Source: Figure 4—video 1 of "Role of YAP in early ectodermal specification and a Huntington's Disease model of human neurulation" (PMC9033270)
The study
The authors grow neuruloids, self-organizing human embryonic stem cell colonies on circular 500 µm micropatterns that model human neurulation, and examine the Hippo-pathway coactivator YAP in normal colonies and in isogenic colonies carrying a Huntington's Disease (HD) mutation.

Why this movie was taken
It is the HD member of a set of live recordings that includes wild-type colonies. The cells are RUES2 with 56 CAG repeats in HTT. Green is YAP tagged with GFP at its own gene; red is H2B-mCherry, marking nuclei. Colonies had three days of neural induction (SB431542 plus LDN193189); on day 3 (D3) the medium was changed to SB431542 plus BMP4. One quadrant of one colony is shown in a single merged panel, over the first 24 h after BMP4 was added (D3 to D4). The file has about 48 distinct frames; the frame interval is not stated, and no clock or scale bar is visible in the frames supplied.

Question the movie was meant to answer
In an HD colony, do the level and location of YAP, across the colony and within cells, change during the day after BMP4 is added, and if so where and when?

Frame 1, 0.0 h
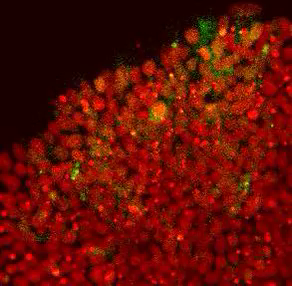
This is a quadrant of a human neuruloid: a crowded ectodermal colony confined to an adhesive disc, with H2B-mCherry marking every nucleus and YAP-GFP reporting endogenous YAP. YAP is the Hippo pathway's output. When LATS kinases are active, as in many dense epithelia, phosphorylated YAP is held in the cytoplasm or degraded; when they are quiet, as in spread or tense cells, YAP enters the nucleus and drives TEAD target genes. Three days of TGF-β/BMP inhibition have biased these cells toward neural fate. Removing LDN and adding BMP4 now lets BMP signal. In neuruloids, the edge then forms neural crest and epidermis while the centre stays neural, and the movie asks whether YAP follows that division in HD cells.

At the start, YAP is low and uneven. It is easiest to detect in a broad band behind the free edge, strongest in one patch near the margin and, averaged along the edge, several cell rows inside the outermost cells. A weaker, diffuse YAP area lies deeper, inside the far flank of the band, about 2.5 times its neighbouring tissue; the rest of the packed interior shows mostly H2B. Several edge cells carry YAP over their nuclei, and one bright cell just inside has it in both nucleus and adjoining cytoplasm. Near the outermost nucleus, YAP fills broad areas free of H2B, so localization is mixed. This bias precedes any BMP4 response and probably reflects lower crowding or higher tension near the edge, though depth and focus could contribute. Small, intense H2B spots are probably condensed chromatin from dividing or dying cells.

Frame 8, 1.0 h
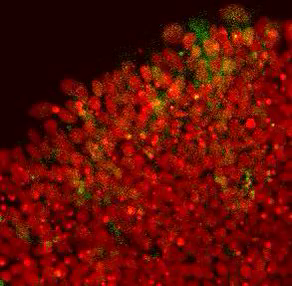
In its first hour with BMP4, the colony keeps its YAP pattern while its margin rearranges. YAP stays highest in the peripheral band and low in the interior, with no coordinated rise or nuclear shift. In other cells BMP phosphorylates SMAD1/5 within about an hour, so signalling may already be under way here without having altered YAP.

Edge cells appear to loosen and spread outward: rounded and elongated nuclei come to lie beyond the earlier margin, though a focus shift could also reveal them. Several of these exposed nuclei carry little YAP while others carry moderate YAP, so a free edge alone does not set its level. In the YAP-rich edge patch, YAP persists in strands between nuclei as well as over several neighbouring nuclei, probably in cytoplasm squeezed between cell bodies. The bright cell just inside holds its YAP for the first half hour, then shrinks to a smaller patch, probably by leaving the focal plane or rounding up rather than by colony-wide regulation.

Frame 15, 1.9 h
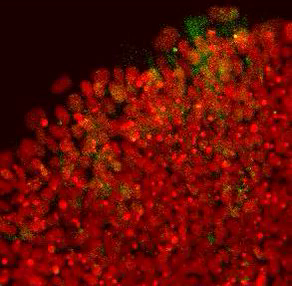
The HD colony still holds YAP in its outer band about two hours into BMP4, with no wave of nuclear entry and no rise in the interior. YAP dims by roughly a quarter to a third at 1.5 h, deep interior included, and recovers by 1.9 h; a reversible change everywhere at once is probably focus or exposure, so it sets a limit on how far any single image can be trusted. In the YAP-rich edge cells, the protein still fills the areas free of H2B beside and below the outermost nucleus that it occupied at the start, which supports the cytoplasmic reading. These cells keep much of their YAP outside the nucleus despite having room to spread. Farther along the edge, a few rounded nuclei carry moderate YAP while neighbours carry almost none, so cells differ individually.

The margin keeps loosening, as one nucleus drifts outward and gaps open behind others. Two short, parallel chromatin bars appear briefly near the edge at 1.6 h, probably an anaphase pair. A compact H2B spot nearby lasts the whole interval, longer than mitotic condensation usually does, so it is more likely a dying cell.

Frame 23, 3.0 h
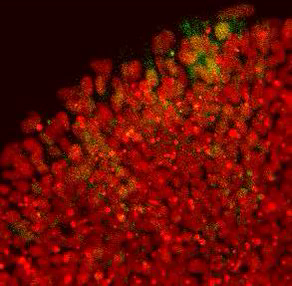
The YAP-rich edge cells now show clear nuclear YAP, though only in individuals. By 2.5 h a round nucleus rich in YAP sits just behind the outermost cell, and by 3.0 h YAP and H2B coincide strongly across it. It is probably the YAP-positive nucleus that has lain slightly deeper there since the start, shifting outward into cytoplasm that already held YAP. Its overlap brightens moderately from 1.9 to 3.0 h, which could be import, but the move or better focus would do the same. Cytoplasmic YAP persists on both sides, so this patch holds YAP in both compartments. Another edge nucleus farther along keeps its YAP throughout, beside neighbours with little.

The outermost nucleus elongates along the edge, consistent with spreading, yet its YAP stays modest. The margin rearranges rather than steadily loosening: the nucleus that had drifted out is drawn back toward its neighbours while gaps open elsewhere. The compact H2B spot persists, favouring a dying cell. The interior remains low in YAP, with no colony-wide response after three hours of BMP4.

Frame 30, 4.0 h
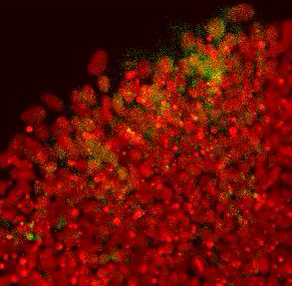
Edge cells are probably extending thin cytoplasm into the free space, and part of their YAP goes with it. By 4.0 h a faint YAP fringe without H2B lies outside the nuclei, running from the YAP-rich patch to its neighbours along the edge. Out-of-focus cytoplasm could look similar. Nuclei also shift outward elsewhere: one leads its neighbours with little YAP, while the smaller nucleus just behind it carries more, so being exposed still does not predict nuclear YAP.

The round nucleus in the YAP-rich patch loses some of its YAP signal as it moves toward the margin, which fits export or a change of focus and argues against progressive import. The outermost nucleus becomes rounder again, so its earlier elongation was transient and weak evidence for lasting spreading.

Deeper in the colony, a small YAP patch already present at 3.0 h becomes brighter and more compact, perhaps in a rounding cell. Most of the interior stays low, with no coordinated response to BMP4.

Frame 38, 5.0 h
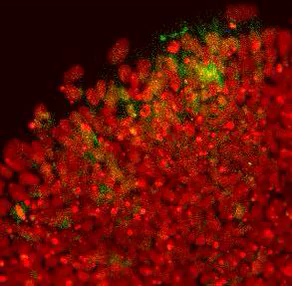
Edge-band cells now keep more detectable YAP in their cytoplasm, still without a coordinated move into nuclei. At 5.0 h the YAP-rich patch brightens over its nuclei and in an H2B-free strand beside them, and similar YAP-filled gaps appear farther along the band. This could be local accumulation, but sharper focus could also explain it because all of it appears in the last half hour. A thin, beaded YAP strand also lies beyond the edge nuclei, probably a protrusion or retraction fibre, supporting the idea that cytoplasm extends there. Meanwhile the round nucleus behind the outermost cell moves back inward, and the low-YAP leading nucleus travels along the margin.

On the far flank, a round, H2B-bright cell appears by 4.5 h, and at 5.0 h its chromatin forms a bar surrounded by YAP. It is probably in metaphase, when nuclear envelope breakdown would mix the two compartments, so this is not Hippo-driven export. The nearby compact YAP patch is a separate object and fades by 5.0 h. The interior stays low.

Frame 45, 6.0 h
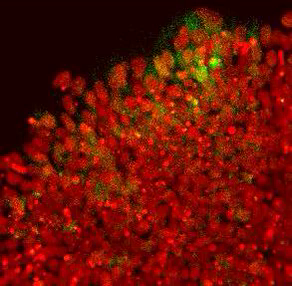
Individual edge-band cells are now clearly YAP-rich, but the HD colony still shows no coordinated response after six hours of BMP4. The YAP-rich patch stays bright, so last hour's rise was not a brief focus effect. By 5.7 h its strongest YAP lies in an H2B-poor strip beside the nuclei. By 6.0 h it resolves into a compact bright focus and a separate rounded body, probably as cells round up or rearrange; new YAP synthesis is not shown.

The leading nucleus, almost free of YAP an hour and a half ago, settles back against the colony and now overlaps moderate YAP, several times more than when it stood clear. Import on renewed contact is possible, but neighbouring cytoplasm lying over it would look the same. The outermost nucleus moves along the margin and shows more YAP by 6.0 h, with YAP-rich cytoplasm beside it. The beaded strand is gone by 5.7 h while a broader cytoplasmic fringe remains, which suits a transient protrusion or retraction fibre.

On the far flank, the metaphase bar is replaced at 5.7 h by two H2B- and YAP-positive bodies either side of its position, probably daughters. One YAP-containing nucleus is evident there at 6.0 h. The interior stays low.

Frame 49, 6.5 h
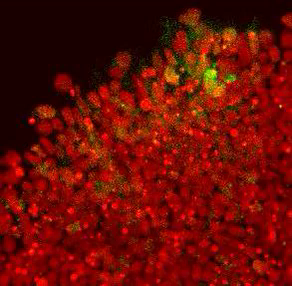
YAP-rich cells are rearranging within the edge band, with no colony-wide change in YAP localization half an hour on. The two brightest YAP objects now lie slightly deeper: the rounded body is brighter and more compact, with a YAP-positive nucleus beside it, while the smaller one is dimmer and largely free of H2B. They may be rounded cells or cell fragments shifting among their neighbours, but identity across this interval is uncertain, so the brightening is weak evidence for accumulation. A large nucleus nearby keeps strong YAP overlap as it appears to move inward.

The outermost nucleus seems to slide along the margin into the YAP-rich cytoplasm that lay beside it. Its overlap with YAP could therefore come from repositioning within that cell, without new import. A diffuse YAP fringe remains beyond it, consistent with a protrusion. Other edge nuclei shift outward with only modest YAP. On the far flank, the YAP-containing nucleus and the adjacent compact H2B spot both persist. The interior stays low.

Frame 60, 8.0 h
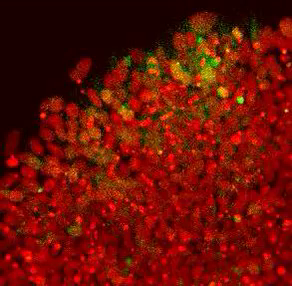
YAP-rich cells now occupy more of the edge band, which may be the first sign of YAP rising beyond the original patch, though individually rather than as a wave. Between that patch and the far flank, a YAP-positive nucleus is detectable at 7.1 h and more compact and brighter by 7.8 h. By 8.0 h several nuclei there overlap strongly with YAP, one with an H2B-poor cap beside it. Accumulation is plausible, but rounding or sharper focus could contribute.

Nearby, two short chromatin bars with YAP between them at 8.0 h are probably an anaphase pair, so that cell's YAP distribution reflects mitosis, not Hippo output. The rounded body has given way to a broader YAP patch, while a compact, H2B-poor YAP body lies deeper, perhaps a cell fragment.

A different low-YAP nucleus now leads, on the far-flank side of the one that rejoined the edge at 6.0 h. It stretches at 7.1 h, rounds up, then elongates again as it travels along the margin, so exposure and deformation have not visibly raised its YAP. The outermost nucleus broadens, perhaps by flattening, yet its YAP stays modest. The interior remains low apart from isolated patches.

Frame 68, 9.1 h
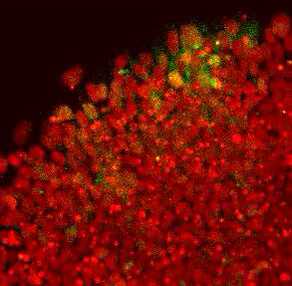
YAP rises in a few edge cells but falls in others, so these HD cells remain out of step about nine hours into BMP4, yet the balance is tipping toward the margin. The outer two cell rows, averaged along the edge, keep a little more YAP than at 8.0 h while rows several cells deeper lose some. The outer rows now exceed the rows behind them, reversing the starting profile. Because a general focus shift would move both together, this redistribution is better evidence than any single bright nucleus.

The outermost nucleus moves back toward the YAP-rich patch, becomes narrower, and overlaps YAP progressively more at 8.6 and 9.1 h. Another edge nucleus, on the near side of the far flank, also gains YAP overlap. Nuclear import is plausible for both, but YAP-rich cytoplasm above or below the nuclei could contribute. Several nuclei between them look dimmer by 9.1 h, so the gain is patchy along the edge. The low-YAP leading nucleus keeps moving along the margin, with a small H2B fragment beside it.

In the YAP-rich patch, the broad H2B-poor strip breaks into smaller foci while an elongated YAP-positive nucleus becomes compact, consistent with cells rearranging. The fringe outside broadens, probably as cytoplasm extends. The deeper compact YAP body is no longer distinct by 8.6 h. The interior stays low.

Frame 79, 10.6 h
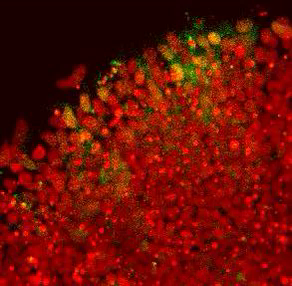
Edge cells keep YAP in individual nuclei while some neighbours probably die, so the HD colony remains a mosaic at 10.6 h. Toward the far flank, two YAP-positive nuclei persist throughout and become elongated, and similar nuclei now sit beside them. Last hour's dimming was therefore not a general loss of YAP from the edge.

Farther toward the YAP-rich patch, a small YAP body at the margin brightens and lacks H2B at 10.1 h; by 10.6 h a string of YAP- and H2B-bearing beads lies there. A fragmenting cell is likely, making the bright YAP a sign of debris or blebbing rather than Hippo output. Within the patch, the deeper compact foci disappear, but one YAP-rich nucleus endures and another appears nearer the margin, perhaps moving into focus.

Two parallel chromatin bars at 9.7 h on the far flank are probably an anaphase pair. The leading nucleus bends and stretches yet stays low in YAP, as does most of the interior.

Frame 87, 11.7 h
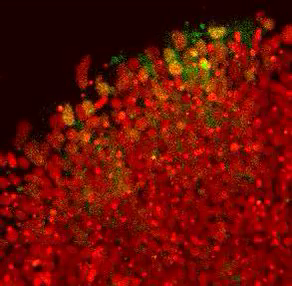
YAP-rich edge cells remain a mosaic nearly 12 h into BMP4, and some of their changing YAP pattern now comes from division. In the YAP-rich patch, condensed chromatin forms an oblique bar at 11.2 h. By 11.7 h two short, parallel bars sit there with H2B-free YAP between them, probably metaphase followed by anaphase. That YAP reflects mixing after envelope breakdown, not Hippo-driven export. Another dense chromatin bar, with almost no YAP around it, appears among the YAP-positive nuclei toward the far flank at 11.7 h. If it too is a metaphase plate, cells with little YAP divide as well.

A compact cell strongly positive for both YAP and H2B appears just deeper at 11.2 h. A similar body lies nearer the margin by 11.7 h, perhaps the same rounded or dying cell moving, but the jump leaves its identity open. Nearby, one YAP-positive nucleus reaches the margin and flattens along it, still YAP-rich.

The beaded string breaks up by 11.2 h into a few scattered fragments, and by 11.7 h few remain, as expected if debris disperses, while YAP-bearing material persists there. The three YAP-positive nuclei toward the far flank endure, so their YAP is sustained. The leading nucleus straightens, still with little YAP. The interior stays low.

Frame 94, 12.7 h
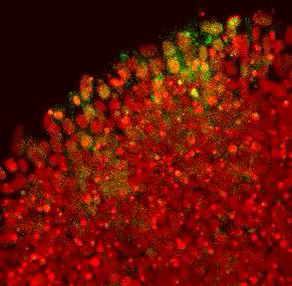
The leading nucleus rejoins the colony edge, and nuclear YAP becomes more common among its neighbours, making this the strongest case yet for a gain along the margin. By 12.3 h that nucleus, or another replacing it, lies farther in, shorter and clearly overlapping YAP, and it still does at 12.7 h. Cells have closed the gap behind it, leaving a smoother margin. Renewed contact has therefore not lowered its detectable YAP, though improved focus at 12.3 h could exaggerate the gain.

In the YAP-rich patch, several nuclei now stand out with YAP both over and between them. A YAP-rich nucleus appears at the margin by 12.3 h and brightens, as the H2B-free YAP beside it thins to strands. It could be a post-mitotic nucleus regaining YAP, but the suspected division was not followed continuously.

Toward the far flank, a YAP-positive nucleus becomes small and compact beside an H2B fragment, perhaps dying. Faint YAP persists inside the edge band, while the deep interior stays low.

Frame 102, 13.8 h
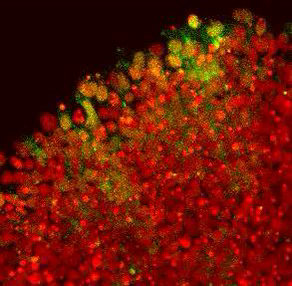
Nuclear YAP now spans more of the margin in this HD colony, supporting last hour's suspected gain. By 13.8 h most edge nuclei between the YAP-rich patch and the far flank show moderate YAP over H2B, including several that were dimmer. Negative neighbours remain among them, so cells still respond individually. Rising YAP or import is plausible, though overlying cytoplasm could contribute.

In the YAP-rich patch, the inner part becomes a broad, H2B-poor YAP area, probably spread or piled-up cytoplasm, so the gain is not purely nuclear. A round, YAP-rich nucleus seems to slide along the patch's margin. The compact YAP- and H2B-positive body just deeper shrinks by 13.2 h and is gone by 13.8 h, consistent with a dying cell being cleared.

Toward the far flank, a YAP-positive nucleus stretches into a bent rod beside a reopened gap, so the smoother margin was transient. Faint YAP speckle persists, perhaps more widely, inside the edge band; the deep interior stays low.

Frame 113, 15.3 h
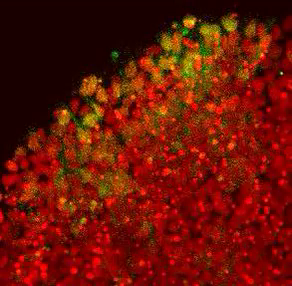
YAP-positive cells now extend along both sides of the original patch, so the gain along the margin in this HD colony lasts past 15 h and widens. On the side away from the far flank, a marginal nucleus with moderate YAP is much richer in it by 15.3 h, and neighbours behind it show some overlap. On the far flank, a few edge nuclei also gain modest YAP. Sustained accumulation is more plausible than a brief focus effect, but low-YAP nuclei still sit among them.

Not every YAP-rich body belongs to this gain. The round cell at the patch's outer margin stands clear of its neighbours throughout, with compact, bright chromatin and small H2B fragments beside it, so it is probably rounding up to die. Just outside the edge, a small H2B-free YAP body persists from 14.3 h, probably a bleb or cell fragment.

In the patch, the broad H2B-poor area narrows into strips between nuclei by 14.7 h, as expected if cytoplasm is squeezed by rearranging cells; YAP there remains both nuclear and cytoplasmic. The bent rod persists at 14.3 h, then gives way to rounder YAP-positive nuclei, so its stretching was transient.

A diffuse YAP patch inside the far-flank band endures, while the deep interior stays low.

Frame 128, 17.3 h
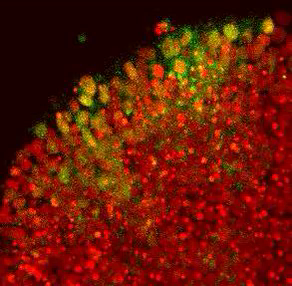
Margin cells keep their gain in YAP past 17 h, and cytoplasmic as well as nuclear YAP now stands out in this HD colony. A YAP-rich nucleus occupies the margin away from the far flank from 16.0 h onward, and a small, H2B-poor, YAP-bearing cell becomes distinct at the far-flank edge by 16.4 h. A YAP fringe broadens outside the nuclei beside the original patch, probably as spread cytoplasm.

Within the patch, one round nucleus carries YAP but sits in a brighter YAP collar by 16.9 h, so much of that cell's YAP is cytoplasmic. Clustered foci just deeper flare at 16.9 h and fade by 17.3 h, perhaps passing through focus.

At the patch's outer margin, the rounded cell's chromatin looks fragmented at 16.0 h. An H2B- and YAP-bearing body, probably the same cell, then lies free of the margin at 16.4-16.9 h and sits against it again, with more clumped H2B, at 17.3 h. A shed, dying cell fits this sequence. The H2B-free YAP body drifts away from the edge, supporting a detached fragment over an attached bleb.

The diffuse YAP patch inside the far-flank band persists; the deep interior stays low.

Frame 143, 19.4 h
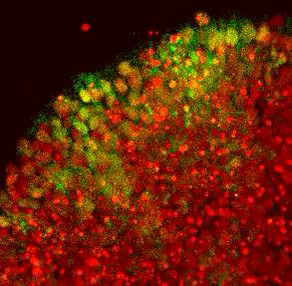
YAP-bearing cells now fill most of the outer band of this HD colony, from the original patch through the far-flank edge and several cell rows inward, with YAP both in and between nuclei. YAP dips slightly by 18.3 h, then steps up by 18.8 h and stays bright at 19.4 h. The step is about 1.4-fold in the outer rows but nearly twofold in the deep interior, with mean H2B unchanged. A change that reaches every depth within half an hour fits refocusing better than synchronized YAP synthesis. YAP's enrichment over nuclei falls at the same step, from about 1.7- to 1.4-fold, so that is weak evidence for export. The earlier gradual gain is stronger biological evidence.

Near the patch, one H2B-bright nucleus enlarges and opens into a ring by 18.3 h, probably prometaphase chromosomes seen end-on. Little YAP surrounds it; the YAP collar belongs to the neighbouring cell. At 18.8 h an H2B-dense bar lies nearby, perhaps its metaphase plate. On the far flank, another chromatin bar at 18.3 h carries YAP over and beside it, probably a second metaphase cell, so dividing cells also differ in YAP.

On the far flank, H2B-free YAP caps a YAP-rich marginal nucleus by 18.8 h, probably spread cytoplasm. A detached H2B body drifts outside, consistent with continued cell shedding. The deep interior keeps only sparse YAP.

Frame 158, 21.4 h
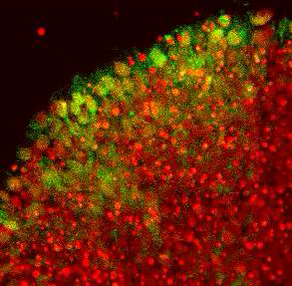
Edge cells of this HD colony keep YAP high through 21.4 h, so the jump at 18.8 h was no momentary focus excursion, though a lasting focus shift could still have exaggerated it. Since that step, the far flank and the original patch hold their level while margin cells between them gain about a third more YAP. A rise in one stretch of the edge, with the deep interior steady, is not explained by a general change of focus. The band does not advance steadily inward. Diffuse YAP inside the far-flank band persists, with a faint extension farther in; most of the deep interior stays low.

On the far flank, an H2B-free YAP strip arches over marginal nuclei at 20.0 h. A dense chromatin bar stands beneath it with H2B-free YAP on both sides, so part of the strip is probably the cytoplasm of a cell in metaphase. By 20.5 h the strip has dispersed and YAP-positive nuclei lie either side of the bar's place, possibly daughters. Several YAP-rich nuclei form a cluster there by 21.4 h, so sustained nuclear YAP is plausible.

In the original patch, bright foci give way to a more diffuse signal after 20.0 h, perhaps as cells rearrange. A rounded, H2B-poor YAP body appears beside it at 21.4 h, perhaps a swollen or rounding cell. Compact H2B bodies with little YAP persist nearby, probably dying cells, while an outlying YAP-positive nucleus elongates along the margin.

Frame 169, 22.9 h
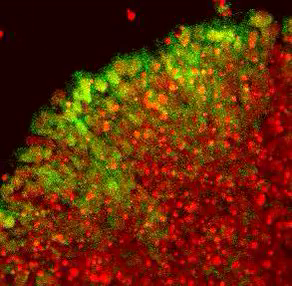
Edge cells keep their YAP gain to nearly 23 h while regrouping and shedding neighbours, and this HD colony's outer band now looks almost continuous. YAP still climbs on the far flank and between it and the original patch, by roughly a fifth to a third since 21.4 h, while the patch's own margin stays level. The stretch between them is now at least as rich as the patch, so the band is filling in where YAP started low. On the far flank, the clustered YAP-rich nuclei tighten and elongate by 22.4 h, then form a column running inward from the margin with YAP also between them. Crowded cells probably realigned there; sustained nuclear YAP remains plausible, but overlying cytoplasm could contribute.

Beside the original patch, the rounded YAP body persists at 22.0 h and is gone by 22.4 h, as broad H2B-poor YAP spreads through the patch. It may have flattened or merged from view, but its fate was not followed. Nearby, two YAP-rich nuclei draw together along the margin beneath a cytoplasmic fringe, more likely neighbours than daughters.

Two marginal bodies, one YAP-rich, detach by 22.0 h and drift outward, so shedding also removes YAP-positive material. Low-YAP cells persist at the edge, and the deep interior stays low.

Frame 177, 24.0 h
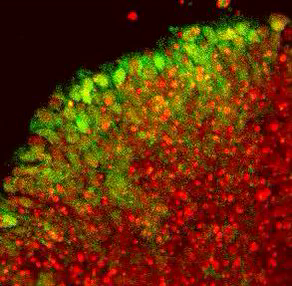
Margin cells of this HD colony end the first day of BMP4 with YAP high in a broad outer band, and they are still rearranging. On the far flank, the column of YAP-rich nuclei breaks up by 24.0 h: its outer nuclei stay YAP-rich at the margin, while the inner strand condenses into a compact, H2B-poor YAP body, probably a rounding cell. Between there and the original patch, another such body appears by 23.5 h, then brightens and reaches the margin, in what is now the richest stretch of the edge. In the patch, the two paired nuclei give way to a row of moderately YAP-positive nuclei under a cytoplasmic fringe.

The diffuse YAP inside the far-flank band spreads and loses its bright focus, without clearly advancing inward.

Over the day, then, YAP rises mainly at the edge, cell by cell, in both nucleus and cytoplasm. The outermost rows begin to pull ahead at about 8-10 h, and the gain is widespread from about 12 h. By 24.0 h those rows carry roughly four times their starting signal, while the deep interior only doubles or triples from a very low level. Local BMP response or edge mechanics could drive this; whether the HD mutation alters it requires the wild-type movie.

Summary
The neuruloid is a confined ectodermal colony in which YAP can integrate cell crowding and tension with the new BMP4 signal. At 0.0 h, YAP-GFP is already uneven: low in most cells, highest in a patch near the free edge, and both nuclear and cytoplasmic. For about 8 h this mosaic persists while the margin rearranges, nuclei wander outward, and cells probably divide or die; individual YAP-rich cells come and go. From about 8 to 10 h the outermost rows pull ahead of the rows behind them, and from about 12 to 15 h more edge nuclei overlap YAP on both sides of the patch. The signal steps up at 18.8 h at every depth, probably helped by refocusing, then keeps climbing mainly at the margin. By 24.0 h, YAP-rich cells form a nearly continuous outer band several rows deep, richest between the original patch and the far flank, and the margin is more compact. Local BMP response, edge mechanics or both could drive this. In hESC gastruloids the SMAD1 response to BMP4 is seen at the colony edge (PMC6234031), and undifferentiated hESC colonies pull hardest there (PMC4585749).

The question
Partly. YAP level clearly rises in the outer band: the outer two rows carry roughly four times their starting signal by 24.0 h. The deep interior gains two- to threefold from a very low level, part of it in the 18.8 h step. Onset is gradual, from 8-10 h; whole-field brightness changes make single steps (1.5, 12.1, 18.8 h) unreliable.

Location within cells is less certain. YAP enrichment over nuclei grows from about 1.3-fold (8-9 h) to 1.7-1.9-fold (13-16 h), then falls to 1.4-fold exactly at the 18.8 h step, so that fall may be optical. The movie supports accumulation in both compartments and shows no clean cytoplasm-to-nucleus switch. One merged plane cannot exclude overlying cytoplasm.

The wild-type recording of the same set also gains YAP at the edge, about fivefold by 24 h, with a clear rise from about 11-12 h and nuclear enrichment near 1.6-fold. With the LATS inhibitor TRULI, enrichment is mostly about twofold throughout, so the measure does detect nuclear YAP. The edge rise is therefore not unique to HD. This colony's rise looks earlier, but one colony each cannot establish a mutation effect, and no recording here omits BMP4.

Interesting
1. YAP is biased to one edge region before any BMP4 response (0.0 h), and that region stays rich at 24.0 h, though cells beside it overtake it. It could be a prepattern set by tension or density. The bias is fairly certain, its cause is not. Test: map YAP before BMP4 across many colonies, with and without blebbistatin.

2. Two nuclei leading the edge stay low in YAP while exposed (4.0-4.5 h; 6.5-11.7 h), and overlap several times more YAP when they, or nuclei replacing them, lie back against the colony (6.0 and 12.3 h). Spreading alone may therefore be insufficient, and neighbours or BMP may matter. Moderate confidence, since overlying cytoplasm could contribute. Test: track single cells with a SMAD1/5 reporter, and omit BMP4.

3. A diffuse YAP area inside the far-flank band is about 2.5 times its neighbouring tissue at 0.0 h and stays above it to 24.0 h, without clearly resolving into nuclei. It may be a fold, cells out of focus, or a cluster with distinct Hippo output. The area is clear, its identity uncertain. Test: image z-stacks with a membrane marker, then stain for TEAD targets and lineage markers, comparing wild type.

